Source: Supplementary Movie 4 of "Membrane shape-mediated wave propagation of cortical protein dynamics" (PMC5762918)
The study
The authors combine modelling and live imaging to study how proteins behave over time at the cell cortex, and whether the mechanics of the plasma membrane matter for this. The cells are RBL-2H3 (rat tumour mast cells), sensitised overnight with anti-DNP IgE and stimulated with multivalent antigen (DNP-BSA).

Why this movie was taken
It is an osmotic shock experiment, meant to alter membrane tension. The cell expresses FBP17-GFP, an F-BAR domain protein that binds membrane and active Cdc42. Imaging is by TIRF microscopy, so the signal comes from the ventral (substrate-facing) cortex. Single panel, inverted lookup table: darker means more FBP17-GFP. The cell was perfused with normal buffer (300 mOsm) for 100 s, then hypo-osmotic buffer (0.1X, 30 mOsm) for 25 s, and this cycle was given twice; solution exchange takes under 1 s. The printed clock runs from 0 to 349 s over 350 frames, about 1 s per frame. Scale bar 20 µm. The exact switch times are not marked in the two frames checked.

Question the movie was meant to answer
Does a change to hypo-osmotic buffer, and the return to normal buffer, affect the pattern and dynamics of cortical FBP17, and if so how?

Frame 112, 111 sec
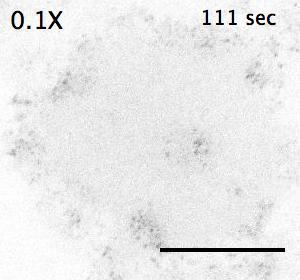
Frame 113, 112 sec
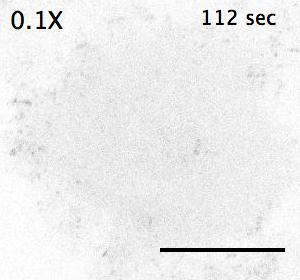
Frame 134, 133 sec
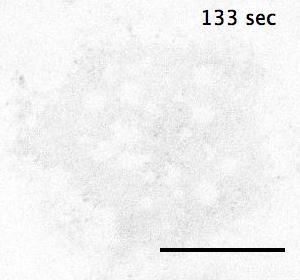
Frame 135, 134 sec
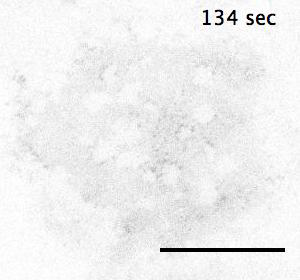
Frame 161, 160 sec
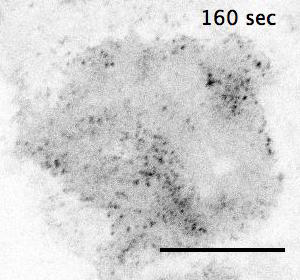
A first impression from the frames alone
FBP17 clustering does not follow the diffuse pool: absent at a denser pool on entry, present at a paler pool on recovery. Seen: at 238-239 s the interior diffuse pool is still visibly grey, yet the interior has no clusters. At 258-259 s the pool is paler, yet puncta and haze are forming. The first shock shows the same order: almost nothing is clustered at 112 s, while puncta appear at 134 s over an equally pale or paler pool. Established: FBP17 binding depends on its concentration, but also on Cdc42, phosphoinositides and membrane shape. Inference: if dilution or distance from the glass alone set a binding threshold, clustering should depend on pool density whichever way the cell is changing. This hysteresis instead points to a variable that resets faster than volume, such as membrane tension falling on shrinkage, or to signalling kinetics. The notes left tension and dilution unseparated, and this comparison bears directly on that.

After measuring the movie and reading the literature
Protein clusters lead the background by 1-3 seconds
In one mast cell, in both of two dilute-buffer shocks, clusters of the membrane-binding protein FBP17 vanished over a slightly denser smooth background than the one over which they returned, but this difference amounts to the clusters changing only about 1-3 seconds ahead of the background, and its cause is untested.

What cannot be decided comes first. This movie has no tension, volume, membrane-gap, Cdc42 or actin signal, so the reader's cause is untested. One cell and two hypo-osmotic shocks are available.

FBP17 forms waves of puncta over a smooth ventral background. The reader noticed that puncta vanish on swelling while the background is still grey, and return over a paler one. I counted puncta against background-subtracted pool. At pool about 13, entry holds 1-2 puncta and return 34-51, in 2 of 2 shocks. Patch by patch at pool 12-20, return exceeds entry in 28 of 46 patches (reverse 4) and 27 of 42 (reverse 3). It survives masking around the dark holes and changes of threshold, though it is weak at the strictest one. Implants show that entry detection works but is only about a third to a half sensitive.

Three things shrink it. Frames 236-241, which include the reader's key entry frames, carry about 5 extra grey levels even outside the cell, as a worm-like object passes. The second 0.1X label appears late relative to the cell's response. And the loop nearly closes if the pool is shifted by 1 s in shock 1 or 2-3 s in shock 2. 'Hysteresis' is thus better called a 1-3 s lead of clusters over the visible pool.

The reader's null, pool density alone, already fails without shock: isotonic patches at pool 25-35 are nearly always cluster-free between waves, so absence on entry says little. Return is more informative, since clusters form there at pools where isotonic patches (few at such low levels) had none. Ordinary wave phase gives the opposite direction.

Falling tension is not singled out. In the hyper-osmotic movie clusters return about 3-4 s after reversal, when the cell re-swells, and matched-pool differences there disagree between its two shocks. Refractory rebound is also unsupported: return maxima lie within or only slightly above isotonic maxima. A membrane lifted by trapped water, as in known vacuole-like dilations (PMC4490354), could hide recovered cytosolic FBP17; cluster-to-pool ratios argue against a uniform gap as the whole story but do not exclude it.

The paper shows reversible wave loss (Fig. 4b), attributes it to tension, concedes the volume effect, and controls volume only for hyper-osmotic shock (Supplementary Fig. 5). It does not compare entry with return. FBP17 structures lost and regained across hypo-osmotic shock are known (PMC6925243). What remains new is a small timing lead in one cell.

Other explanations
These overlap; probabilities need not sum to one.

1. Tension fall restores clustering (reader's preferred reading), about 20% as main cause. For: the source model has a tension window; return accompanies shrinkage. Against: in Movie 5 clusters also return about 3-4 s after return begins (from frame 130-131), while the cell re-swells and tension should rise. Quick return is not specific to falling tension.

2. Signalling/refractory reset, about 25%. For: waves are excitable, and clustering is gated without any shock. Against: I expected a rebound overshoot and it is not supported. Return maxima 150 and 186 vs preceding isotonic maxima 190 and 167 in Movie 4; 153 and 141 vs 172 and 190 in Movie 5.

3. TIRF gap hides a recovered cytosolic pool on return, about 30%. For: dark holes cover about 8-13% of the cell on return, and masking them raises the pool estimate. Against: the loop survives off holes; cluster signal/pool is 1.03-1.06 on return (frames 135, 260) vs about 0.5, the noise level, on entry, and a uniform gap should dim both. Not excluded: no membrane marker.

4. Exchange between clusters and pool: dissolving clusters feed the pool on entry, forming ones draw on it on return, about 20%. For: has the right direction. Against: isotonic waves do not show this direction. Not directly tested.

5. Pool density alone sets clustering, about 10%. Against: the loop; also isotonic patches at pool 25-30 are cluster-free in 314 of 314 patch-frames and at 30-35 in about 96%, and Movie 3 (no shock) has 3.5-11% clustered in its three middle pool bins. It was therefore never an adequate null. Absence on entry is weak evidence. For: a short delay nearly restores a single curve.

6. Measurement artefact, about 10%. The offset and late label affect shock 2 only; shock 1 has no offset and shows the same order.

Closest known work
Nearest opened: PMC5762918 (source; passages, Fig. 4 and supplements). Same movie, reversible loss of FBP17 waves. Left as new: only the matched-pool comparison of entry with return and the 1-3 s cluster lead, in one cell.

PMC6925243 (opened, keyword passages): FBP17-dependent caveolar rosettes disassemble in hypo-osmotic medium and reassemble on return, and FBP17 limits tension rise. Same: reversible, tension-linked FBP17 structures. Differs: fibroblasts, EM at minutes, no pool.

PMC4490354 (opened, keyword passages): return to iso-osmotic medium makes about 2 µm ventral vacuole-like dilations from trapped water, which collapse on re-swelling. Same: probably the dark holes (inference). Differs: no FBP17 or waves.

PMC10569792 (opened, but only a bibliography passage came back; content known from abstract): I-BAR recruitment after stretch release.

Abstract only, not opened: PMC4455092 (tension alters BAR assembly, simulation), PMC12864879 (curvature starts Cdc42-FBP17-N-WASP clustering).

I found no report of such a loop in these or in my 9 searches, which were not exhaustive.

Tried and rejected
- First loop script gave no output; replaced.
- Hole-edge false peaks: excluded within 6 px, loop stays.
- Thresholds/filters: 8 settings, same direction, weak at the strictest in shock 1.
- Blindness on entry: implants detected, only about a third to a half.
- Clipping: <=1.5% zero pixels, <0.5% in interior.
- Normal wave phase: opposite direction.
- Hysteresis as bistability: not needed, a 1 s (shock 1) or 2-3 s (shock 2) shift nearly closes the loop.
- Rebound overshoot in both movies, claimed in my earlier draft: withdrawn.
- Movie 5 as a repeat: rejected. At pool 34-36 entry/return is 10.0/21.7, 5.4/16.3, 2.1/12.6 in shock 1 but 43.4/15.8, 28.3/12.3, 20.6/9.7 in shock 2.
- Movie 3: quantified, no shock so no loop test. Its lowest pool bin (9.6% clustered) includes cell edge.

